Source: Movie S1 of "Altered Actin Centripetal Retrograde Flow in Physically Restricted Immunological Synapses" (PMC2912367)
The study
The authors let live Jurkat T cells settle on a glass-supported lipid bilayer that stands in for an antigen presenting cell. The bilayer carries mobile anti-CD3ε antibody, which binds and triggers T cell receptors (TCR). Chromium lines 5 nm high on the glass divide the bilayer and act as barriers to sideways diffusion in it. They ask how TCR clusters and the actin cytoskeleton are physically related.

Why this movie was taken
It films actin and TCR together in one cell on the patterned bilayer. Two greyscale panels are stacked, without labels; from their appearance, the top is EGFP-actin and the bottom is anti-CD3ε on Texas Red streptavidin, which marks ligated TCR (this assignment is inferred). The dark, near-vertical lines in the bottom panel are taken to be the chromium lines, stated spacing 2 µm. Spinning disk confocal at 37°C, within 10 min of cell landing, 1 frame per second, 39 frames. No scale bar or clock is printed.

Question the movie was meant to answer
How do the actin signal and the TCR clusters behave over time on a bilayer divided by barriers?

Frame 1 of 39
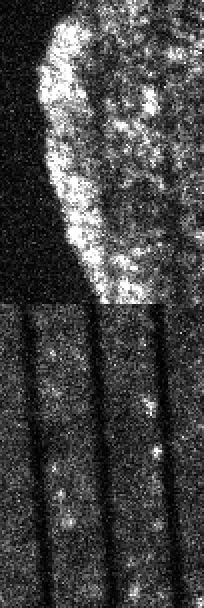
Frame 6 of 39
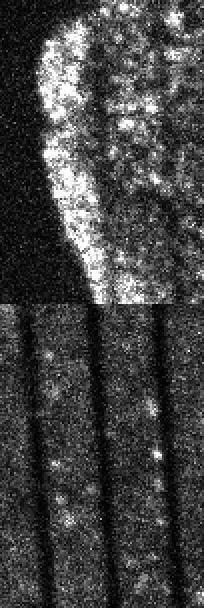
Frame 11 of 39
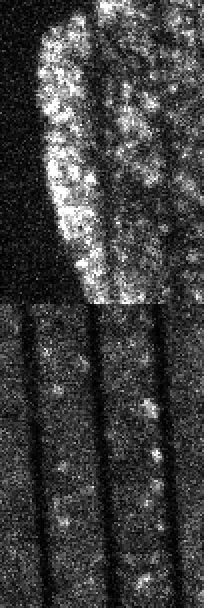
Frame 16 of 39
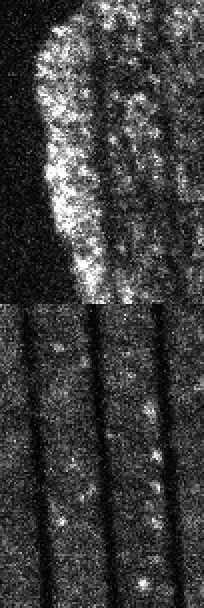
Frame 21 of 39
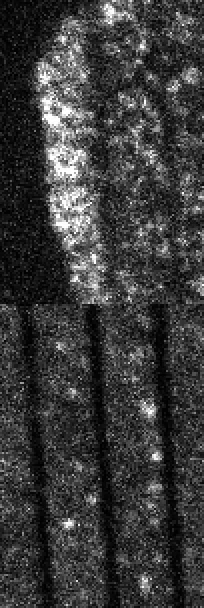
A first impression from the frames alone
The rear of the lamellipodium stays on the line while the front advances, so the margin widens. Seen: the lower margin starts as a thin wedge between the cell edge and the middle line and widens to nearly the whole corridor as the edge advances about 1 µm. Its inner boundary stays on the line. A lamellipodium of fixed depth would be expected to shift its rear boundary with its front. The boundary is already there in frame 1, before the second row of TCR clusters collects, so that row cannot be what sets it. Shading by chromium should dim only a narrow strip, yet actin remains sparse beyond the line. Inference: the line itself, through adhesion, membrane contact or local disassembly, may set where dense actin ends. Chance alignment in one cell is possible.

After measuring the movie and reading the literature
Dense actin rim follows the edge, not line
In this one T cell the bright actin rim seems to end at a metal line on the glass, but where the cell edge advances most the rim first lies across the line and then its inner border retreats with the edge, so the line does not hold that border in place.

Other cells, other line angles and an unpatterned control could not be tested, so this concerns one cell, one line and one advance.

The first reader saw the dense actin rim of a Jurkat cell ending along the middle chromium line while the lower edge moved outward, and proposed that the line fixes the rear of the lamellipodium.

The advance is real: about 30 px (0.9-1.2 µm depending on scale), and the strip between edge and line widens. The lines do not drift.

The fixed rear is not borne out. Chromium transmits only about 0.39 of the actin signal at its centre. With that shadow divided out, dense actin in the first six frames continues past the line in the two lowest rows: 145-167 units, against peaks of 203-226 and interior 60, later falling to 32-36. The band is visible uncorrected. Five of 13 rows advance by at least 8 px. In them the rear moved outward in 5 of 5 at two thresholds and 4 of 5 at the third, and the rim grew deeper in at most 2 of 5 after correction. At the top, where the edge retreats, the rear goes with it (slope 0.95-1.23). Over 130 row-time bins the slope of rear on front is 1.36 (1.06-1.52), while a planted line-fixed boundary gives 0.01. In middle rows the rim slopes down and reaches half height 13-32 px short of the line. The crisp border is a shadow on that slope.

Several measurements go against the simple account. The rim is not of constant depth: it gets shallower in the lowest rows. Without correction, depth grew 5-7 px in 3 of 5 advancing rows at two thresholds. At the 50% level one row's rear moved inward. At 30 px from the edge actin is lower beyond the line than before it, though equal or higher at 40 and 50 px. In y90-210 the front hardly moves and both models fit equally. The strong evidence is thus one event in two adjacent rows.

Best account: the rear goes with the edge and happens to end near a line parallel to it (0.8). What sets rim depth is untested, and TCR friction could add to late narrowing.

The paper does not plot rim depth but says the lines have no apparent effect on actin flow. Figs 2A and S2A show rims crossing lines, though S2C is not decisive. A sharp lamellipod rear without lines is described in T cells (PMC4956410). Adhesion-set boundaries are known in fibroblasts (PMC2535565). Nothing new remains.

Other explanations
1) The line fixes the rear (first reader). For: by eye the rim ends there in most rows; uncorrected depth grew 5-7 px in 3 of 5 advancing rows; at y250-270 the rear sits near -4 px for frames ~10-21; lower actin beyond the line at 30 px. Against: dense actin beyond the line early, rear moves with advance and retreat, planted control. Probability 0.08.
2) Optical shadow only, no density change. For: transmission ~0.39. Against: 20-50 px beyond the line actin is truly 2-4 times lower than in the margin. Probability 0.02.
3) TCR clusters trapped at the line set the boundary by friction. For: slowing at trapped clusters is reported (Figs 5-7). It could contribute to the later narrowing, as clusters collect at the middle line late; not tested here. Against: as a fixed stop it fails for the same reasons as rival 1. Probability 0.06.
4) Dimming, bleaching or focus creates the apparent retreat. For: saturated fraction falls 0.025 to 0.004. Against: thresholds are relative to each row's peak, and comparison across rows at one time gives slope 1.37. Probability 0.04.

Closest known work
PMC2912367 (source, opened): same cell and lines; states lines do not alter actin flow; does not measure rim depth. PMC4956410 (passages opened), nearest for the structure: T cells on anti-CD3 have a bright lamellipod whose inner edge drops off sharply, 2.3-3.0 µm wide with calcium in primary T cells; so a sharp rear needs no line. Differs in substrate and question. PMC2535565 (passages opened), nearest for the first reader's idea: in spreading fibroblasts nascent focal adhesions define the lamellipodium/lamellum boundary, which advances towards them; not what is seen here. PMC5778112 (abstract opening only): integrin engagement slows T cell actin flow. Left as new: nothing beyond a depth measurement in one cell.

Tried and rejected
Speckle lag correlation across the line: too weak (peak r 0.09 across, 0.15 same distance inside the margin, 0.06 beyond), so no claim on flow through the line. Movie S3 front/rear fit: r 0.33, many bins at the search limit, rejected. S3 kymographs show actin ridges fixed at y~110 and ~325 while the edge moves, perhaps the reported TCR friction sites; untested as lines and TCR are not shown. The 50% level is noisy (r 0.61, SD fixed depth 14.4 against 17.7 px).

